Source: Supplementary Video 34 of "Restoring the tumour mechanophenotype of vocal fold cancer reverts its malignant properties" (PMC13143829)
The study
The authors compare human cell lines derived from an early (T1, mobile vocal fold; UT-SCC-11) and an advanced (T3, immobile vocal fold; UT-SCC-103) vocal fold cancer with non-cancerous keratinocytes (NC; HaCaT). They examine adhesion, collective movement and responses to mechanical stimulation.

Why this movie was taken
It is part of a spheroid 'wetting' assay, which tests how a 3D cell aggregate interacts with a matrix-coated surface. Cells formed spheroids overnight in low-attachment round-bottom wells and were then moved to plates coated with fibronectin (10 µg/ml). Three panels, left to right: NC, T1, T3, one spheroid centred in each. Phase contrast, no fluorescent marker; 4x objective. One frame every 10 min for 48 h; the printed clock reads hours:minutes. Scale bar 500 µm. The matching figure panels use control IgG; the video caption does not state a treatment.

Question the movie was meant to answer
How does each type of spheroid behave on the fibronectin-coated surface over two days, and do the three cell types differ in extent, speed or shape?

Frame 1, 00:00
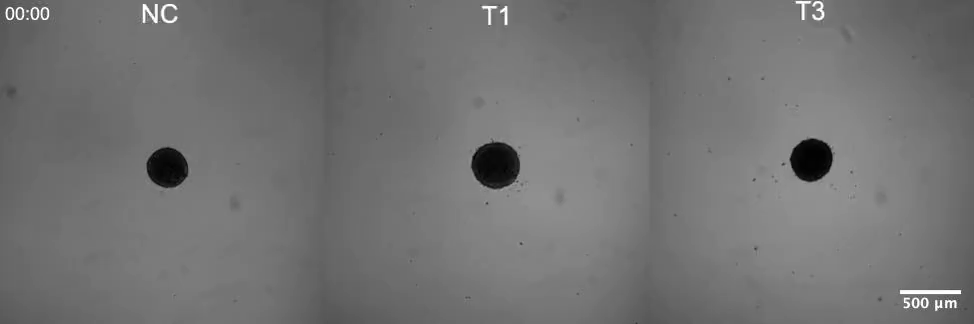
Each panel holds one epithelial aggregate poised between two adhesions. Cell–cell contacts, mainly cadherin junctions coupled to contractile actomyosin, hold the cells together and round the aggregate up much as surface tension rounds a droplet. Integrins on cells touching the floor can bind fibronectin, build focal adhesions and let those cells extend lamellipodia and pull outward. In other spheroid systems, an aggregate spreads into a sheet, or "wets", when substrate adhesion and traction outweigh cohesion and cortical tension; otherwise it stays rounded. The assay therefore asks how keratinocytes, early-stage and advanced cancer cells settle this balance, and whether any spreading cells stay joined or scatter.

For now cohesion dominates in all three. The spheroids are compact, nearly circular and so thick with packed cells that they block the light, with no thin skirt of cells on the fibronectin around them. They are roughly 330–400 µm across, T1 slightly the largest, so later spreading should be judged against each one's starting size. T1 has a slightly paler rim, probably a thinner or looser outer layer rather than spreading. The specks around T1 and T3 are probably loose cells or debris left from aggregation or transfer. Whether integrins have already engaged underneath cannot be seen.

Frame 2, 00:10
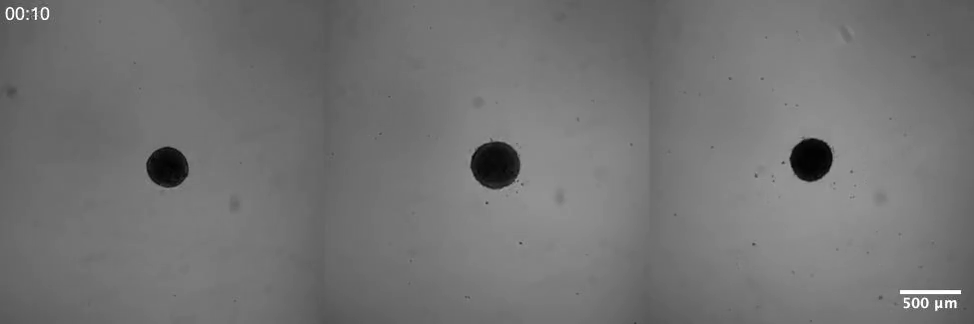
All three spheroids are still held in their rounded, cohesive state: after ten minutes on fibronectin, none has put out a skirt of spreading cells, and the NC, T1 and T3 outlines stay compact and nearly circular. T1's edge looks marginally wider, but a slight change of focus could account for so small a difference, so it does not count as spreading.

This delay is expected. Integrins can bind fibronectin within minutes, but the rounded cells underneath must then build adhesions, polymerise actin into lamellipodia and pull against neighbours that are still tightly joined. That early work probably takes place on the underside, hidden by the opaque aggregate, so the unchanged outlines do not show that adhesion has failed. The loose specks around T1 and T3 stay close to where they were, with only small shifts and no visible flattening, so they give no evidence of cells migrating out of the spheroids.

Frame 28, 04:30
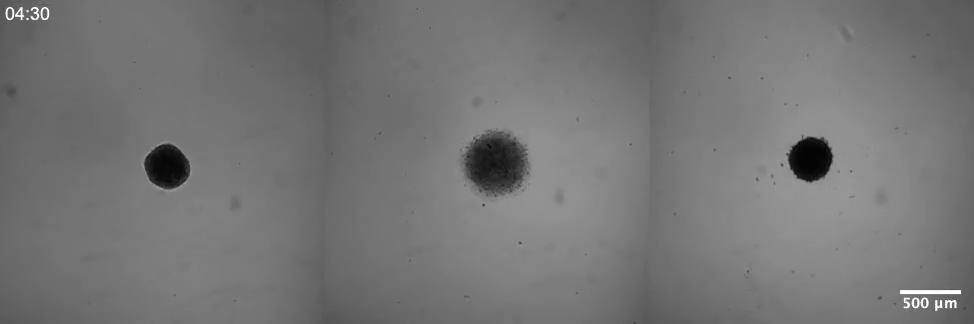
The T1 cells are the first to tip the balance toward wetting: their aggregate is collapsing outward onto the fibronectin. The rim begins to loosen within the first hour, is clearly fringed by 01:40, and then advances steadily and almost equally in all directions. The diameter has grown from roughly 400 to 550 µm, nearly doubling the footprint. The spheroid also becomes paler, even at its centre, so cells are probably moving from the thick mass into a flatter layer. Integrin-based traction at the base probably drives this, helped by junctions weak enough to let cells slide past one another. The grainy edge fits that loosening, although single cells have not clearly scattered, and weak cohesion alone could contribute.

NC cells remain tightly joined: their aggregate widens only slightly, becoming a little angular with a smooth edge, perhaps the first anchorage. T3 stays dense and compact, its edge merely bumpier, so cohesion still prevails there.

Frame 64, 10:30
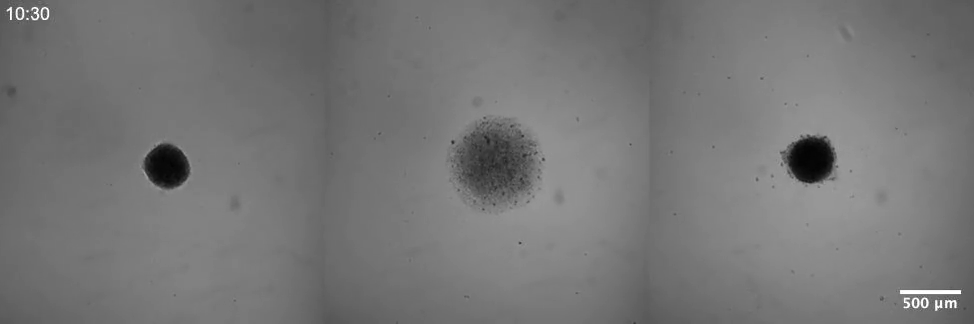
The T1 aggregate keeps wetting the fibronectin, turning from a thick mound into a broad, thin disc. It widens from about 550 to 800 µm, doubling its footprint again, and its edge advances at a fairly steady 20 µm/h on all sides. The centre pales as the disc widens, which supports redistribution of existing cells into fewer layers; proliferation could add little in six hours. A pale outer skirt now extends past many of the dark grains, probably flattened cells crawling on integrin adhesions. The grains themselves, some carried outward, are probably rounded or dying cells on top. The margin stays nearly circular with no clear scatter, so T1 cells seem to rearrange freely while remaining largely together, though individual junctions cannot be resolved.

T3 begins to wet locally. A patchy fringe of cells thickens around a still opaque core, and from about 08:30 a thin, see-through flap appears at the rim; by 10:30 two such pointed flaps stand on opposite flanks. Flat, tapered flaps point to cells gripping fibronectin and pulling, whereas other bumps on the rim may still be loosely attached cells. NC remains compact and smooth, its diameter growing by only about 2%, so cohesion still holds it.

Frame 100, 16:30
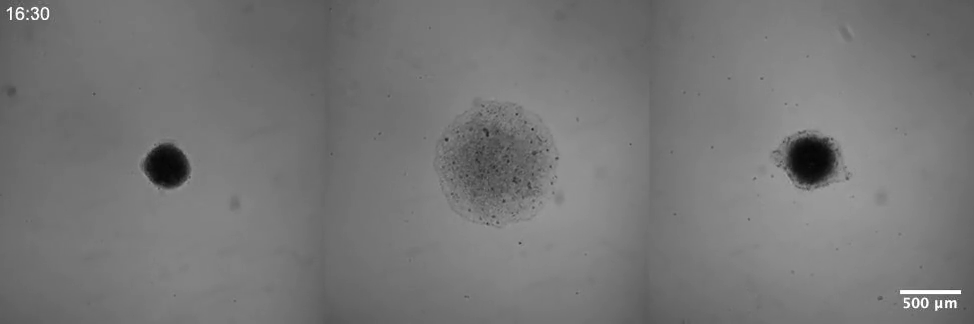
The T1 cells now advance as a cohesive sheet: a pale, flattened layer bounded by a continuous, faintly lobed edge surrounds the thinning mound. The disc widens from about 800 to just over 1,000 µm, and its edge still moves at about 20 µm/h. The centre keeps paling, so the mound is still feeding cells into the layer. Some dark grains ride outward with the edge while others fall behind it, as expected if they sit on top of a crawling basal layer. The shallow lobes probably mark places where groups of border cells pull slightly harder, but neighbours stay joined and none clearly break away.

T3's two pointed flaps lengthen and become joined by a narrow, uneven skirt that surrounds most of the core by about 14:30. The skirt is now clearly made of attached, spreading cells rather than shed ones. The core stays opaque and hardly shrinks, so only outer cells seem to engage fibronectin while the bulk remains cohesive.

NC cells make their first local advance: from about 12:30 a small point on one flank and a faint, thin film on an adjacent side creep 15–25 µm onto the fibronectin, while most of the rim barely moves. A few basal cells have therefore probably begun to pull, without loosening the mass.

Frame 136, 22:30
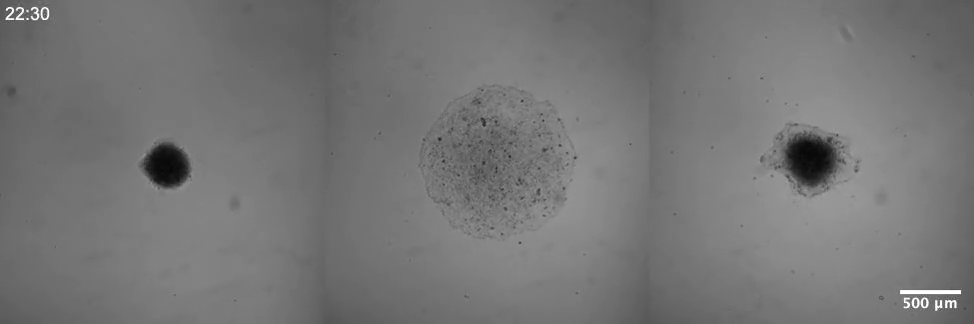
The T1 aggregate has nearly completed its conversion from mound to sheet. Its diameter grows from about 1,000 to 1,300 µm, the edge still moving at roughly 20 µm/h, while the darker centre fades almost into its surroundings. That steady advance, as little mound remains, suggests that crawling cells in the layer pull it outward, rather than pressure from a central pile pushing it. Spreading the starting volume over this area would leave an average thickness of only about 25 µm; division may now add cells but cannot be seen. The border becomes more scalloped yet stays continuous, so the sheet remains cohesive.

T3's skirt broadens into a thin, angular apron, drawn out at a few points to about 850 µm across its longest axis. Traction is probably concentrated in those groups of cells. The core's margin turns blurred and slightly paler, suggesting that it is starting to supply cells, though its centre stays opaque.

NC's flank point and neighbouring film persist and creep outward by another 10–20 µm, so its cells are holding on to fibronectin rather than probing it briefly. The mass behind them stays dense, its cohesion still prevailing.

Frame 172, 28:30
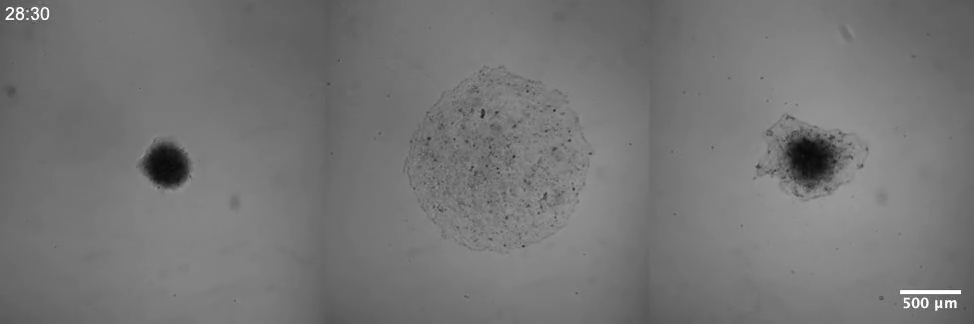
The T1 sheet keeps expanding even though its reserve of stacked cells is almost spent. It widens from about 1,300 to 1,530 µm, still at nearly 20 µm/h at the edge, as the last darker patch near the centre fades. The starting volume spread over this area would average just under 20 µm thick, so much of the sheet is probably one or two cells deep. This supports traction by crawling cells as the driver; further growth must increasingly come from flattening or division, neither resolved here. The border roughens but stays continuous, so junctions still hold.

T3's mound now clearly feeds its apron: the core's edge breaks into a grainy, paler halo and the opaque centre shrinks, while the apron's longest axis reaches about 940 µm. Its persistent corners suggest that a few border groups still lead.

NC's point and film extend a little further and begin to link into one faint, narrow fringe along that side, and the mass behind starts to pale very slightly. A few cells may be moving down into the fringe, but the bulk stays compact.

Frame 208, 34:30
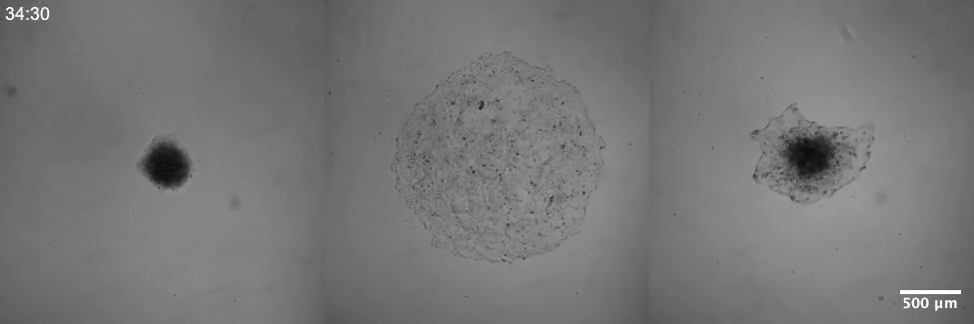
The T1 sheet is now spreading mainly by drawing out cells that are already flat. Its diameter grows from about 1,530 to 1,740 µm, adding some 30% in area, and the edge moves at about 17 µm/h, slightly slower than before. The starting volume would now average only about 14 µm thick. A dark clump a little over halfway out moves outward about 70% as far as the edge, and grains nearer the centre move progressively less. If these grains ride on the cells beneath, the whole interior is extending too, probably by flattening, unstacking or division, with tension passed through intact junctions. The scalloped border remains continuous.

T3's corners lead again: the apron reaches about 1,010 µm across as points extend, leaving straight or concave edges between them. Such edges suggest contractile tension slung between strongly adhering groups. The core keeps paling and shrinking at its margin, so it still supplies cells.

NC's fringe becomes a small but definite pale lip along one side, supporting local spreading; the bulk stays cohesive.

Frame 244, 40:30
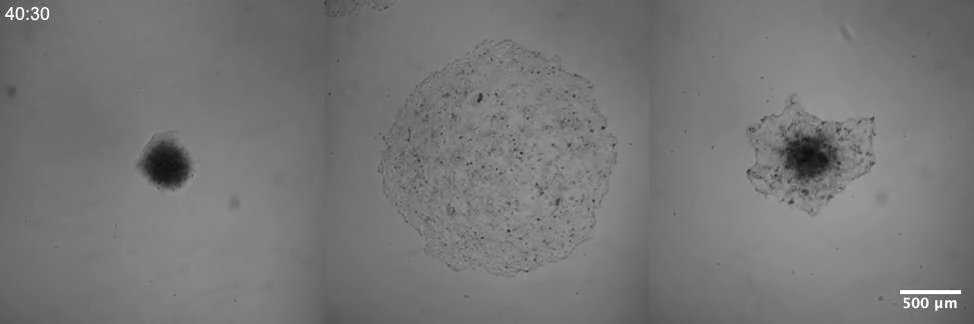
The T1 sheet keeps stretching throughout rather than only at its border. It widens from about 1,740 to 1,950 µm, with the edge still near 17 µm/h. The dark clump, now nearly 60% of the way out, moves outward about 60% as far as the edge, as expected if it rides on cells that share the stretch evenly with joined neighbours. The starting volume would now average only about 11 µm thick, so division is increasingly likely to contribute, though none is resolved. The scalloped border stays continuous. A second grainy patch enters at a corner of the T1 field, probably other cells spreading in the well, not escapees from this sheet.

T3's apron grows by shifting its leaders: the previously leading corner on one flank nearly stalls while a new point extends on another side, so its short axis gains more (about 810 to 985 µm) than its long one. The core still pales at its margin, feeding the apron.

NC's lip broadens by some 20–25 µm and the mass behind pales a little more, but the dense mass remains cohesive.

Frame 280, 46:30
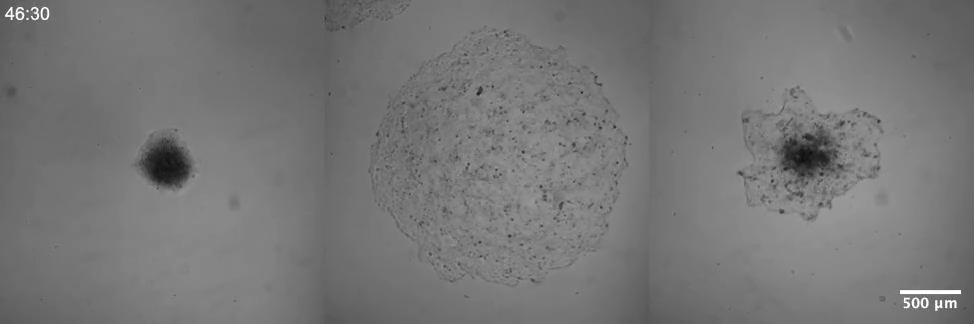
The T1 sheet keeps expanding but is now slowing more clearly: it grows from about 1,950 to 2,120 µm, and its edge advances at 14–15 µm/h, down from about 17. The starting volume would average only 9–10 µm thick, so already flat cells may be limiting further stretch, with division, unresolved here, possibly adding area. The dark clump keeps almost the same fractional distance from centre to edge, consistent with stretch shared across joined cells. The lobed border remains continuous. The separate patch at the field's corner also advances, supporting a second spreading population.

T3's apron gains about 110 µm along each axis, now up to roughly 1,180 µm. Its leaders broaden into lobes and the flank beside the lower points fills in, while smooth concave arcs persist between other lobes, probably contractile margins slung between strongly adhering groups. The core's edge breaks into smaller clumps but its centre stays dense, so wetting remains incomplete.

NC's lip turns greyer and grainier, perhaps as cells leave the mass, yet cohesion still dominates.

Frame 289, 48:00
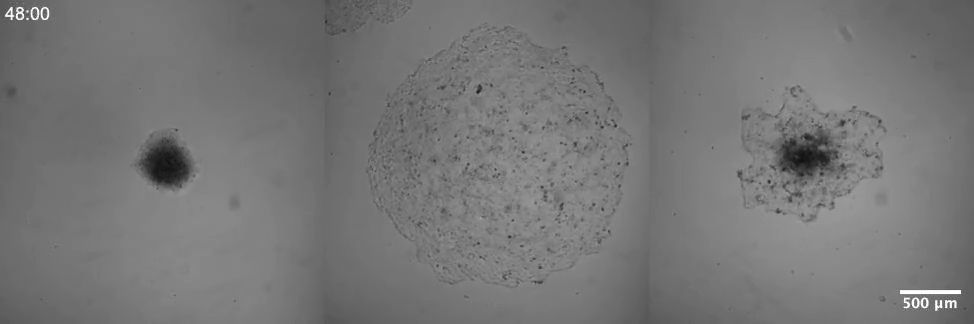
The three aggregates finish in different states of wetting, with little new change in these last 90 minutes. T1 cells still crawl outward as a joined sheet, from about 2,120 to 2,170 µm across. This fits the recent edge speed of roughly 15 µm/h, though the interval is too short to tell whether slowing continues. The sheet has not reached a resting size; its area is now nearly 30 times the starting footprint.

T3's apron advances by a few tens of micrometres at most, mainly at its lobes, while concave margins and the dense core persist. Its cells therefore adhere and pull, but the mound is only partly converted. NC shows no measurable change, with cohesion still holding its mass behind a narrow lip.

Spreading thus ranks T1, T3, NC, and does not simply rise with tumour stage. Stronger traction, weaker cortical tension or more fluid junctions could each explain T1's lead; one unlabelled spheroid per line cannot separate them.

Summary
Each aggregate balances cohesion, through cell–cell junctions and contractile cortices, against integrin-based adhesion and traction on fibronectin. All three begin compact, about 330–400 µm across. T1 tips toward wetting first: its rim loosens within the first hour and is clearly fringed by 01:40. The mound then empties into a continuous sheet, about 800 µm across at 10:30, 1,300 at 22:30 and nearly 2,200 at 48:00. Its edge moves at close to 20 µm/h until about 28:30, then slows gradually to roughly 15, which suggests crawling cells pulling outward while staying joined; grains throughout the sheet move out in rough proportion to their distance from the centre, so the interior stretches too. T3 stays dense for hours, shows its first flat flaps between 08:30 and 10:30 and has a skirt around most of its core by about 14:30. That skirt becomes an angular, then lobed apron, up to about 1,200 µm across, fed by a shrinking but persistent core. NC remains a cohesive mass, but puts out a small point and thin film on one side from about 12:30, which merge into a narrow, grainy lip. Adhesion, tension and junction strength are inferred, not seen.

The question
The movie clearly answers how these three spheroids differ, but only partly how the cell types differ, with one spheroid each. T1 spreads earliest, fastest and furthest, as a nearly circular sheet whose area grows almost 30-fold (10:30, 22:30, 48:00). T3 spreads later and less, roughly tenfold in area, with a lobed apron around an incompletely emptied core (10:30, 22:30, 48:00). NC barely spreads, not quite doubling its footprint including its lip (16:30, 40:30, 48:00). The order is T1, T3, NC, so spreading does not rise simply with stage. T1 was still expanding at the end, and causes cannot be separated. Replicates would be needed.

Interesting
T1's edge slows only mildly, from about 20 to 15 µm/h over two days, although its mound is spent by about 30 hours. Fluid-like breast carcinoma spheroids on a matrix-coated surface instead gained area roughly in step with time, which means a steadily slowing edge [PMC12442610]. Crawling cells in the T1 sheet therefore probably set the pace. I am moderately sure. T1 cells do appear to divide in a companion monolayer movie, so growth may add area. Tracking labelled nuclei, measuring traction and blocking division would separate crawling, stretch and growth.

T3's apron has lobes joined by smooth concave arcs. Contractile actomyosin cables may hang between strongly adhering leader groups; keratinocyte sheets are known to build such cables where they span non-adhesive gaps [PMC4309897]. The shape is clear; the cause is uncertain, since uneven cell supply could also produce it. Staining actin and phosphorylated myosin, cutting an arc by laser or inhibiting myosin would test this.

NC cells begin a lip only after about half a day, mainly on one side, and it stays small. Inability to grip fibronectin is unlikely, because HaCaT cells seeded as single cells attach to it and spread within hours [PMC4309897]. Strong cohesion in the aggregate, or time needed to loosen junctions or deposit matrix, fits better; the spheroid may also simply have settled unevenly. Confidence is low from one spheroid. Replicates, side-view imaging and blocking E-cadherin or β1 integrin would help.

